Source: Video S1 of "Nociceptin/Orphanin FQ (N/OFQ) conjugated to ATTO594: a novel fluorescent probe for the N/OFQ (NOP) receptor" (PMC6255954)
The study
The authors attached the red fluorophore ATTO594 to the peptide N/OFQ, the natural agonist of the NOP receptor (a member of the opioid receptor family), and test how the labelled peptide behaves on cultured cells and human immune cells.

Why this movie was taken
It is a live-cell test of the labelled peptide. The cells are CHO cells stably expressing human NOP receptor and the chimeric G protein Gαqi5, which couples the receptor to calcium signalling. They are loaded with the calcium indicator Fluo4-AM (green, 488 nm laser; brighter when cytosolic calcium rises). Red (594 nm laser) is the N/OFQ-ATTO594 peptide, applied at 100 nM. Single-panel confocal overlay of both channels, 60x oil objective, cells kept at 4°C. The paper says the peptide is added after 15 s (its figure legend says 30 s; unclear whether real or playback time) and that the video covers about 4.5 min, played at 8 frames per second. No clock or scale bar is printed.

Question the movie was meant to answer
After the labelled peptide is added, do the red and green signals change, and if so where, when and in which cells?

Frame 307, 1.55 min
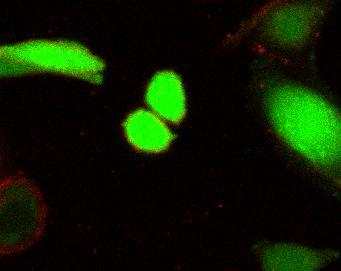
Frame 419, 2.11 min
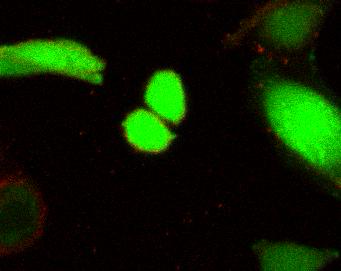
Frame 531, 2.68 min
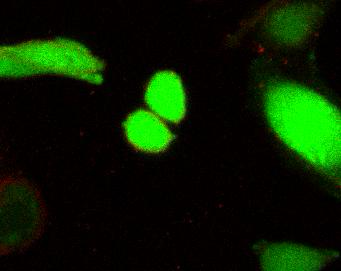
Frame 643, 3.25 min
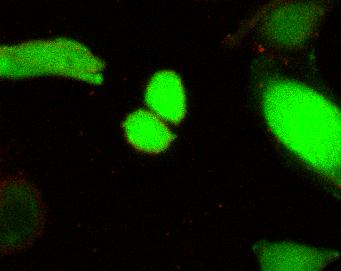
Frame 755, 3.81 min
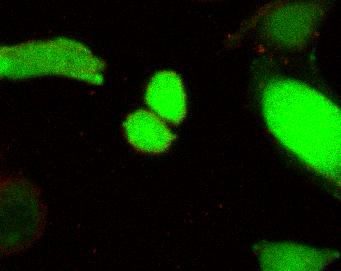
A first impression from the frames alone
Minutes-long Fluo4 climb in the two broad cells after most bath peptide has gone. Seen: after the second shared step the large broad cell rises steadily until most of its body saturates, and the lower broad cell roughly triples by the end. The rise is slow and does not resemble the brief early transient. The large cell's thin skirt and coverslip spots brighten and dim together while its body keeps climbing, so simple focus wobble explains it poorly. Inference: delayed calcium overload from cold-slowed pumps, store-operated entry, light stress, or de-esterification of remaining Fluo4-AM, which would raise signal without any calcium change.

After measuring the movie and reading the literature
Two flat cells slowly brighten in the cold
In one chilled dish, two of seven measured cell bodies brighten clearly in a calcium dye and keep doing so long after most of the labelled drug has left, but with no control movie neither calcium nor the drug is shown to be the cause.

No control field exists, so neither calcium nor the peptide can be shown as the cause; what follows is about a dye signal in one movie with seven measured cell bodies.

Two of the seven end clearly brighter than before peptide once gain steps are removed: the lower flat cell at 2.34-fold, unclipped, and the large flat cell at no less than 1.48-fold, where the display saturates. The other five end between 0.47- and 1.26-fold. The reader's tripling of the lower cell is correct from frame 209, when the signal had faded. The climb is not strictly confined to the two cells: the ring cell gains 1.7-fold from that low point, and a strip beneath the spindle reaches 1.86-fold of its starting level.

The two shared jumps are not calcium. Every region is multiplied by about 1.27, and red does not follow at the second. Matching Figure 4D to the movie suggests about 2 s per frame, so the climb lasts about 23 real minutes (inferred).

Focus is a serious concern, and part of the evidence goes against a calcium reading. From frame 209 to about 301 all seven bodies rise while the large cell's skirt and flanks dim, as a shared focus shift would give. I cannot assign that early part. Later, the lower cell still rises at matched skirt brightness, 93, 125, 162 and 169 at frames 439, 619, 791 and 817, while the spindle falls. Focus fits with two proxies account for -20 to +8 units against a gain of 114-125. That makes the late rise of the lower cell secure as a signal. The large cell's rise is likely but mixed with clipping and a widening outline.

Slow calcium elevation in the cold is my best guess, at about 45%. Cooling raises Fluo-4-measured calcium in immune cells, and CHO cells can hold calcium high through entry. Against it, five neighbours in the same cold bath and light do not show a comparable rise, and late dye hydrolysis or shape change remain open. The climbing regions show the least bound red, so dependence on visible bound peptide is not supported.

The paper reports slow cold calcium but plots only the two small cells; its supplement has nothing on this experiment. Their plotted fivefold jump is not seen at the matching frames, perhaps from different scaling. The modest lesson: a slow Fluo-4 climb at 4°C is not by itself evidence of receptor activation.

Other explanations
1. Focus, rounding or swelling, alone or as a main part: about 25% overall, higher for the large cell and for frames 209-~301 in every cell. For: opposed oscillation of thin and tall structures, all 7 bodies rising early as the skirt falls, widening outline of the large cell. Against, lower cell only: the skirt fit gives -9 to -20 units and the spot fit -1 to +8, against +114 to +125 measured; it climbs at matched skirt level; its edge moves <1 px. Both fits need an assumed smooth trend, and the skirt may carry real signal.
2. Late de-esterification or redistribution of dye: about 25%. For: 1 µM Fluo4-AM 45 min, 3 min wash; the lower and ring cells start dim. Against: the equally dim top-right cell ends at x0.97 of pre-peptide; cold slows esterases (established knowledge). No test available.
3. Gain or display change: <3% for the climb; it explains the two steps but cannot raise one cell while another falls.
4. Light stress: a possible trigger; no unlit field.
5. Response graded with bound peptide: not supported. Late-window red (95th percentile) is 39 and 50 in the climbing regions, 90-108 elsewhere; weak, since the focal plane may miss their membranes.

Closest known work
Nearest, opened: PMC3952256, a meeting abstract: lowering temperature raises Fluo-4-measured calcium in immune cells, blocked by Ruthenium Red. Same: cold and Fluo-4. Differs: other cells, plate populations, no peptide. Left as new here: only that, in one CHO field, single cells differ widely (x2.34 to x0.47), with calcium unproven.
PMC6255954 (source, opened in passages): same movie; reports the rise in two other cells.
PMC3599152 (opened in passages): CHO-M3 sustained calcium after agonist, dependent on entry; fast onset, room temperature, fura-2.
PMC9140256 (opened in passages): CHO-hNOP-Gαqi5 with FLUO-4 perfused at 36°C; no cold result in passages read.
PMC8064508 (opened in passages): related ATTO ligand; no calcium imaging in passages read.
PMC11234650 (search abstract only, not opened): calcium pump limits prolonged bulk calcium; not a cold test.

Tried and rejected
Repeated frames: none. Global step as source of the climb: rejected. Focus as the whole cause: rejected for the lower cell after ~frame 301 only; not rejected for the early rise or the large cell. My first draft called the focus effect wrong in sign throughout; with the spot proxy, or in frames 209-299, the sign can be positive, so that is withdrawn. Noise as a test of gain versus laser: inconclusive. Trigger by a bath event at frames 209-223 (bath red 11 to 9, ~0.4 px shift): one event, left unclaimed. Searches on AM-ester drift and phototoxicity: nothing close.

